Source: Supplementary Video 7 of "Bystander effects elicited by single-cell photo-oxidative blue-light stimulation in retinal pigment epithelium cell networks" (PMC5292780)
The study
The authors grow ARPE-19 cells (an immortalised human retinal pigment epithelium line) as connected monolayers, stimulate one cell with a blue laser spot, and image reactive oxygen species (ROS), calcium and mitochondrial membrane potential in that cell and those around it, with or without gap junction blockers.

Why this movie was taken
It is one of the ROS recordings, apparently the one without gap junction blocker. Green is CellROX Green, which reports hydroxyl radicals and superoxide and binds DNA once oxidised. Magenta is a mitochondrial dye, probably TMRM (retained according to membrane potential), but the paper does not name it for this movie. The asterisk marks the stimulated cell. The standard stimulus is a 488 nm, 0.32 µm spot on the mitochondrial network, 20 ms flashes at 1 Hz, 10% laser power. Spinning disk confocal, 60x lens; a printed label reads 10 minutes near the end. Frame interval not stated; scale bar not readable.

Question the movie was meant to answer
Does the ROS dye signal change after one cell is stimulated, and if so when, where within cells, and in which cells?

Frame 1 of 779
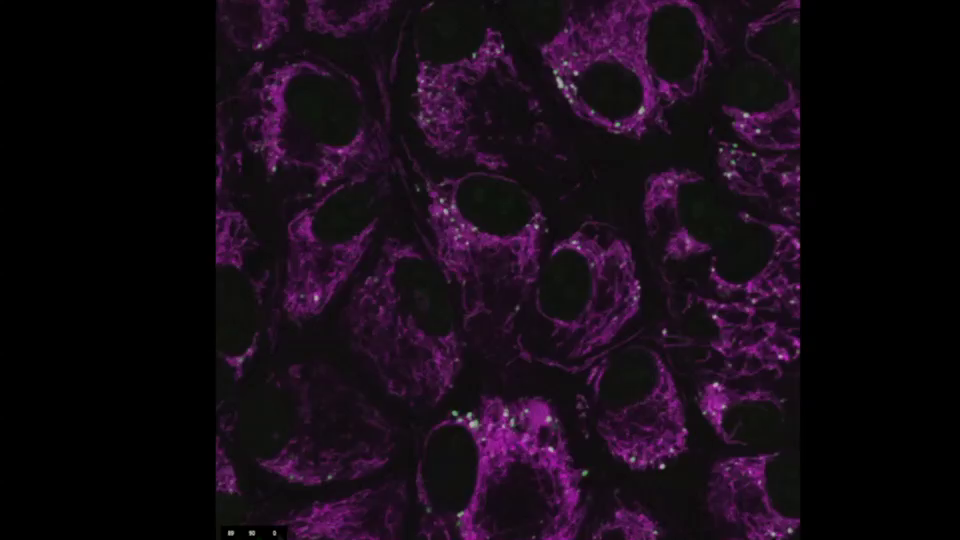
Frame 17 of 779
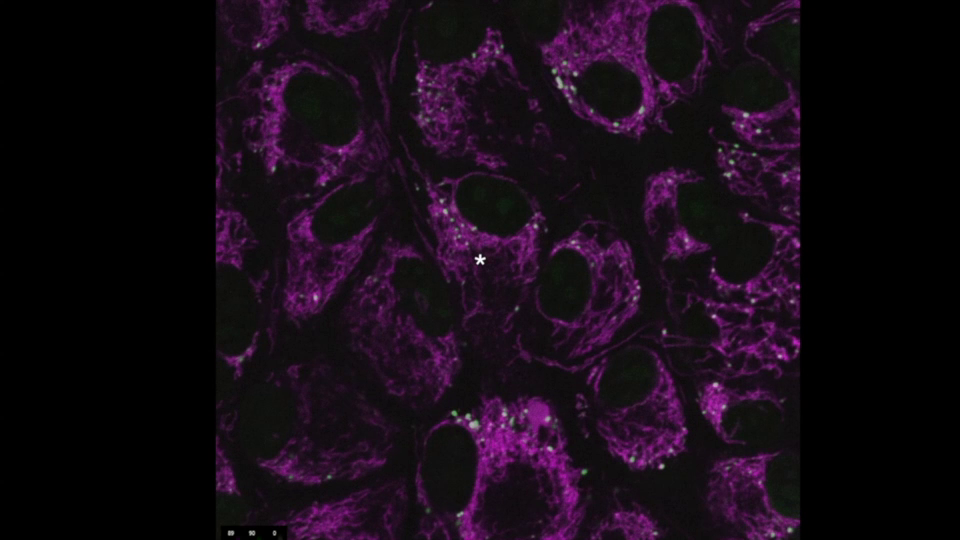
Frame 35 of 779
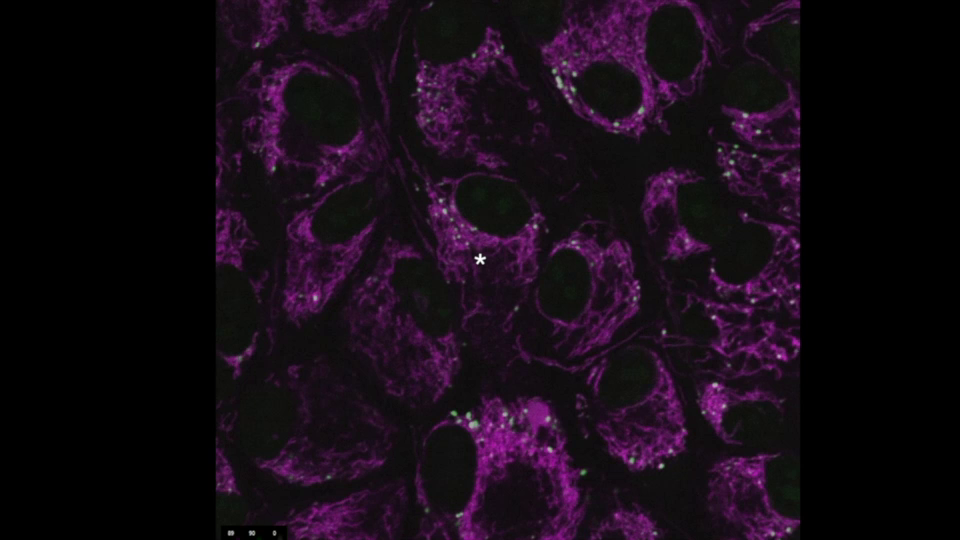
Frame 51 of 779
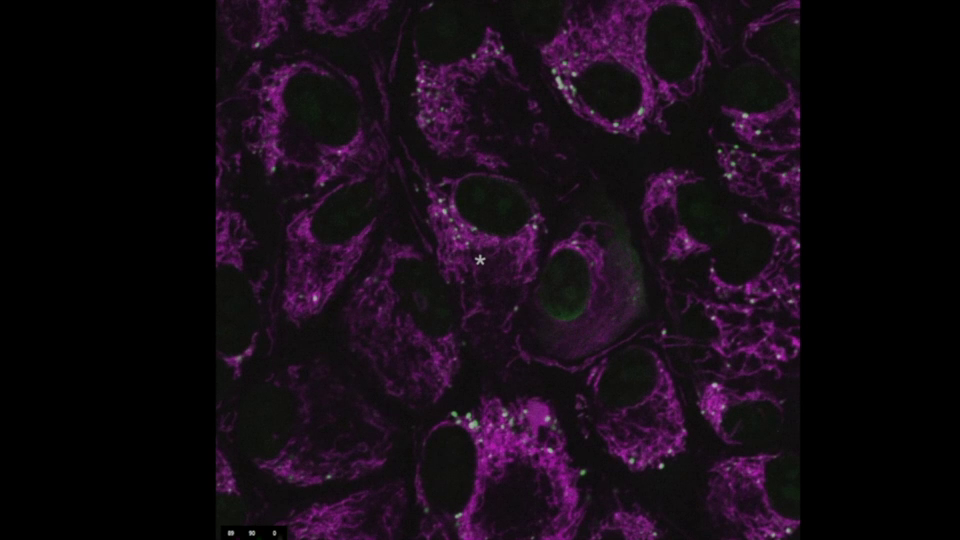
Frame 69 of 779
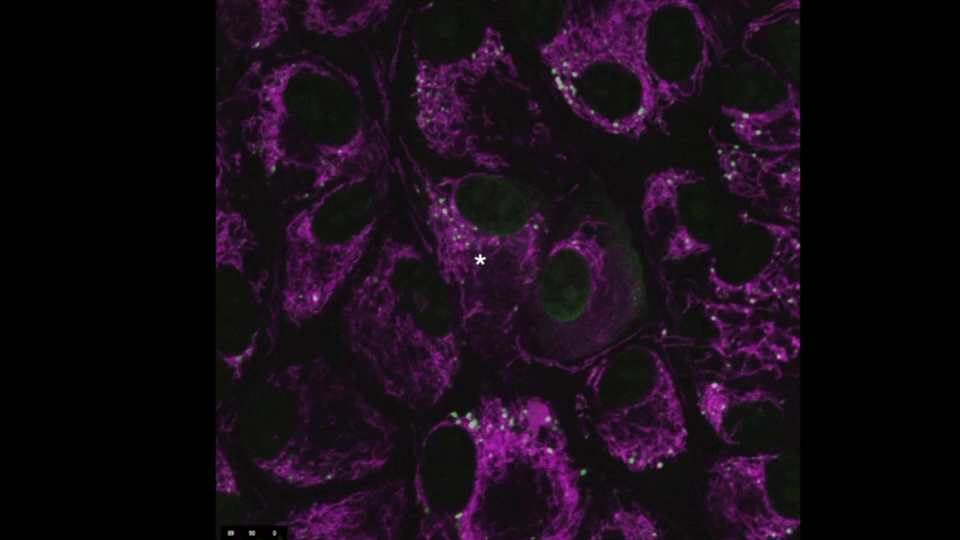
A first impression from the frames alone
A neighbour responds abruptly before the cell carrying the asterisk. Seen: the first responder's threads dissolve and CellROX haze appears by frame 45, while the marked cell still has sharp threads and a dark nucleus at frame 51. The neighbour is abrupt and reversible; the marked cell is slow, regional and irreversible. Inference: the asterisk could be misplaced, scattered light could have hit a sensitive neighbour, or a fast messenger (calcium, ATP, peroxide) could trip a threshold there before the directly lit cell fails. The different shapes suggest triggered permeability transition in one cell and progressive photodamage in the other.

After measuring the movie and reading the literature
Neighbour's mitochondria fail before the marked cell's
In one recording, one unmarked neighbour abruptly lost its mitochondrial dye pattern several seconds before the cell marked as laser-stimulated visibly changed, and recovered about a minute later, but the movie does not show whether the laser was already on.

What could not be tested comes first: the movie carries no laser log, calcium channel or inhibitor, and I identified no unstimulated control. Order can be measured; cause cannot.

The observation holds for one neighbour in one movie. The cell to the right of the asterisk keeps sharp mitochondrial threads until frame 41. By 43 most are gone, with diffuse dye across the cytoplasm and green haze at the far margin and lower nuclear rim. Texture contrast nearly halves between adjacent decoded frames, 0.23 to 0.13, stays low for about 76 frames (about 67 s), and returns to 0.22 by frames 121-129 with the same thread layout. A perinuclear cap never dissolves. Nuclear CellROX rises and does not return.

The marked cell is flat through frame 47, steps slightly at 49, clearly at 53-55, then loses contrast region by region past frame 150 and ends dark. The neighbour leads by about 5-10 s on the label-based scale, only a few picture refreshes.

None of five other movies clearly repeats this (0 of 5). One caveat: s2 shows weak, untested green rises beside the marked cell just before its jump. In Video 8, the best match, mitochondria near the asterisk vanish by frames 21-27; the same subtraction finds no early damage here in either cell.

A wrongly placed asterisk is unlikely: the marked cell alone shows the irreversible loss typical of stimulated cells in the paper, and the neighbour recovers. Stray exposure is not excluded.

The decisive unknown is laser onset. Label onsets, and Video 8's identical labels, point to about frame 23-27, so the event would fall about 15 s into stimulation. The paper's 2.64 s latency and the stimulus line in Fig 2b point to about frame 46-55, after it. Then no signal from the marked cell is needed. A lower-right cell shows a similar haze near frames 505-570, but late enough to be a bystander response. The authors' statement that imaging alone is harmless counts against a spontaneous event.

Permeability transition is plausible but untested; nuclear green could be released CellROX as much as new ROS (inference).

The paper cites this movie for the opposite order and, in what I read, does not mention the exception. Fig 4d already plots slow recovery in a primary neighbour. What remains new is one abrupt, early, reversible case: mainly a caution that this movie does not illustrate the stated order.

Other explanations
1. Laser already on; a fast messenger (peroxide, calcium, ATP) trips a sensitive neighbour before the marked cell visibly fails (about 30%). For: adjacency; label extrapolation; the text reports fast H2DCFDA spread. Against: no local change in the marked cell before frame 49; collapse strongest on the far side; no clear repeat in 5 other movies. Untested: no messenger was imaged.
2. Laser also or instead hit the neighbour, by misplaced mark or stray light (about 15%). For: it responds first. Against: the marked cell goes irreversibly dark, as stimulated cells do in Fig 2b, Fig 4 and Video 8, while the neighbour recovers; no pinpoint loss in the neighbour. Needs the laser coordinates.
3. Focus shift, contraction or editing splice (about 5%). Against: confined to one cell, persistent nuclear green, sharp surrounding cells.
Remaining about 5%: other.
Mechanism, separate from order: permeability transition fits the abrupt reversible course but any uncoupling would look the same. Nuclear green may be CellROX redistributed from depolarised mitochondria rather than new ROS (inference).

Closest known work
Nearest: PMC5292780 (source, opened): same movie; reports ordered spread outward, and plots a neighbour's slow fall and recovery of mitochondrial signal. Left as new: one neighbour preceding the marked cell, with an abrupt, about 67 s reversible collapse.
PMC5680572 (opened): the authors' commentary, repeats the ordered scheme.
PMC9146742 (opened, passages only): model of transient then permanent depolarisations under light-plus-TMRM stress in heart cells; same transient/permanent distinction, but pores within a cell, not a neighbour preceding a target.
PMC2813265 and PMC7519669 (search summaries only, not opened): abrupt synchronised mitochondrial collapse through ROS-induced ROS release, heart cells.
One search for bystander cells responding before the irradiated cell returned none; that is a thin search.

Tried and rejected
Early local laser hole in either cell before frame 42: none in main, obvious in Video 8 with the same test. Fig 2a as a time calibration: different field. Laser onset from labels and asterisk fades: label onsets give about frame 23-27, label centres and Fig 2b about 55; unresolved. The asterisk fades near frame 47 but also at every label change, so it is not a flash marker. The green onset map for Video 8 was noisy and not used for order; images and the mitochondrial map were used. Weak pre-onset green in s2 neighbours was not resolved.

